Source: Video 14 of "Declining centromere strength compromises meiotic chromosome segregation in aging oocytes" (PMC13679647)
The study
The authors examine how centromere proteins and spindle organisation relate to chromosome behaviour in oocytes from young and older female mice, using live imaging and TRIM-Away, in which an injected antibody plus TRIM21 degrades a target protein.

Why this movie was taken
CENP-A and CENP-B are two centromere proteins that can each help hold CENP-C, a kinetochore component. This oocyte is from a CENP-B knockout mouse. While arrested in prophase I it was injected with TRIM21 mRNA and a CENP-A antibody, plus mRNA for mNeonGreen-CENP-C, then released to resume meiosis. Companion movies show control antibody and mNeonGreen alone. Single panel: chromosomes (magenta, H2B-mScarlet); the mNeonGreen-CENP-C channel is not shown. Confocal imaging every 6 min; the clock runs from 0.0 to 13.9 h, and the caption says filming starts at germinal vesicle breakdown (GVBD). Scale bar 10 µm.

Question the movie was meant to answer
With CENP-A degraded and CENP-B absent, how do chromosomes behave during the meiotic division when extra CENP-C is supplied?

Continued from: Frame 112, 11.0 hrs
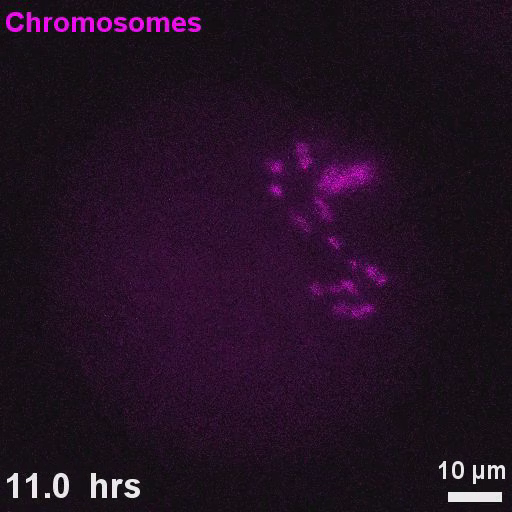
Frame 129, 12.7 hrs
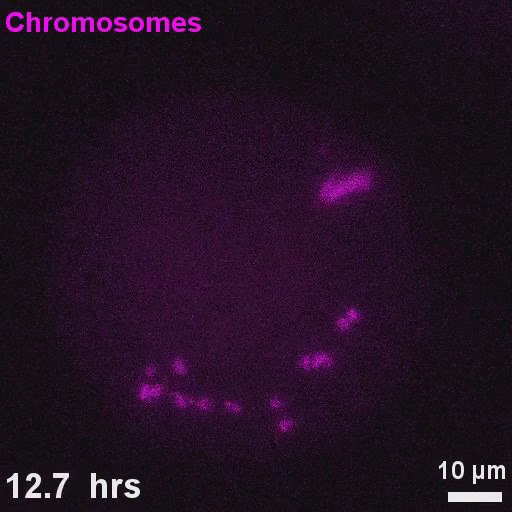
The oocyte's free chromosomes now migrate away from the compact cortical mass as two loose groups, sweeping along the cell periphery without aligning. By 11.3 h, roughly nine bodies form an open cluster about 25 µm ahead of six or seven still beside the mass. The leading group then travels some 50 µm round the cortex by 12.7 h, near 0.6 µm per minute, and most of the other group follows. The mass stays put while its neighbours leave, strengthening the polar body reading.

Such linked movement suggests one shared meiosis II array, with groups near its two ends, sliding along the cortex, perhaps by actin-driven flow; rotation of the oocyte beneath a fixed polar body is possible. Normally this spindle stays anchored near the polar body with chromosomes at its equator. By 12.7 h the bodies instead string along a 40 µm arc. Supplied CENP-C has therefore not restored alignment here either, although its loading remains unseen. No sister separation is resolved.

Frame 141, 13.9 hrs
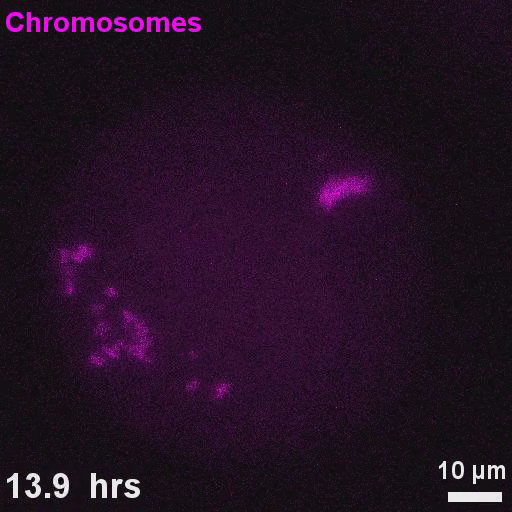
The oocyte's free chromosomes keep sweeping along the cortex and partly gather between two ends of a probable meiosis II array, but form no plate by the end of the movie. The leading group moves a further 27 µm or so, slower than before, and bunches into a clump about 7 µm across by 13.3 h that has loosened again by 13.9 h. Trailing bodies converge from a long chain into a ring about 12 µm wide by 13.7 h, which opens into an arc by 13.9 h, roughly midway between the leading group and two or three stragglers.

Central gathering could mean some kinetochores still grip microtubules, as at 6.9 h, but chromosomes still span about 40 µm. The cortical mass stays put, further supporting a polar body set. This oocyte therefore probably completed an anaphase I partition, yet extra CENP-C did not secure lasting alignment in either division. Whether CENP-C failed to load or loaded without enough support, and whether it helped at all, requires its channel and the companion controls.

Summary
In meiosis I, kinetochores built on CENP-C let microtubules align 20 bivalents, and separase then releases the homologs. In this CENP-B knockout oocyte, targeted for CENP-A degradation and supplied with CENP-C, H2B shows the bivalents condensing by about 0.5 h, stretching out over some 50 µm at 0.9 h and drawing back by 1.4 h, but then failing to hold a common equator. From 1.7 to 6.5 h they move individually and in both directions within a field that mostly spans 35–46 µm after 2.7 h, probably along microtubules but without lasting attachment to both poles. About half gather into a plate-like group at 6.8–6.9 h. It loosens by 7.2 h, and the oocyte probably enters anaphase I near 7.3–7.4 h with chromosomes still unaligned.

From 7.4 h the oocyte's outline bulges around the cortical chromosomes, as in polar body extrusion, and lagging chromosomes are collected into two compact sets by about 7.9–8.2 h. The bulge then subsides and the sets meet in the image. One disperses, while a cortical bar persists with about the same share of H2B signal as the earlier cortical set, probably in a polar body lying over the oocyte. From 9.2 h the free chromosomes spread, then from about 11 h travel along the cortex, and at 13.9 h they still form no plate.

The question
This movie answers the question partly. With extra CENP-C supplied, the chromosomes still align poorly: they are scattered at 3.8 and 5.7 h, only partly gathered at 6.9 h, and show laggards during probable anaphase at 7.6 h. The bulge at 7.6 h, the two sets at 8.2 h and the persistent cortical bar at 13.9 h suggest that division nevertheless occurred, although no membrane or spindle is labelled and neither set can be counted. The free chromosomes also remain unaligned at 13.9 h.

In the companion movies, control oocytes with and without extra CENP-C form a plate by 5.9 h and a compact meiosis II group beside the polar body. The CENP-A-targeted oocyte given mNeonGreen alone behaves much like this one: scattered, partly gathered just before anaphase, and unaligned again afterwards. So this oocyte shows no visible rescue, but each condition is one oocyte. The movie cannot show whether CENP-A was lost or whether CENP-C reached centromeres; those points need the CENP-C channel and more oocytes.

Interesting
1. Anaphase probably begins near 7.3–7.4 h, soon after only about half the bivalents gather, and earlier than in the two companion controls (later than 8.4 h), as it does in the companion without extra CENP-C (about 6.4 h). The checkpoint may be weak because poorly built kinetochores recruit little Mad2, or it may tolerate misalignment, as reported for a few misaligned bivalents in mouse oocytes [PMC3898714]. I am moderately confident of the timing. Imaging securin or cyclin B1 with Mad2, with and without an Mps1 inhibitor, would test this.

2. Chromosomes without stable alignment still move up to about 7 µm in 6 minutes and later collect into two sets. Chromosome arms, through chromokinesins or lateral microtubule contacts, may supply movement that kinetochores do not. The movement is clear, but the mechanism is a guess; a companion CENP-A-depleted oocyte with labelled microtubules does show chromosomes scattered along a spindle that elongates, shortens and turns. Cold-stable fibre assays and Kid (KIF22) depletion would test it.

3. After 11 h the free chromosomes travel some 75 µm around the periphery, away from the cortical bar. A meiosis II spindle with poor chromosome clustering may fail to anchor beneath its actin cap, or the oocyte may rotate under a fixed polar body. I am confident of the relative movement, not its cause. Labelling spindle, membrane and actin, and inhibiting Arp2/3, would separate these.

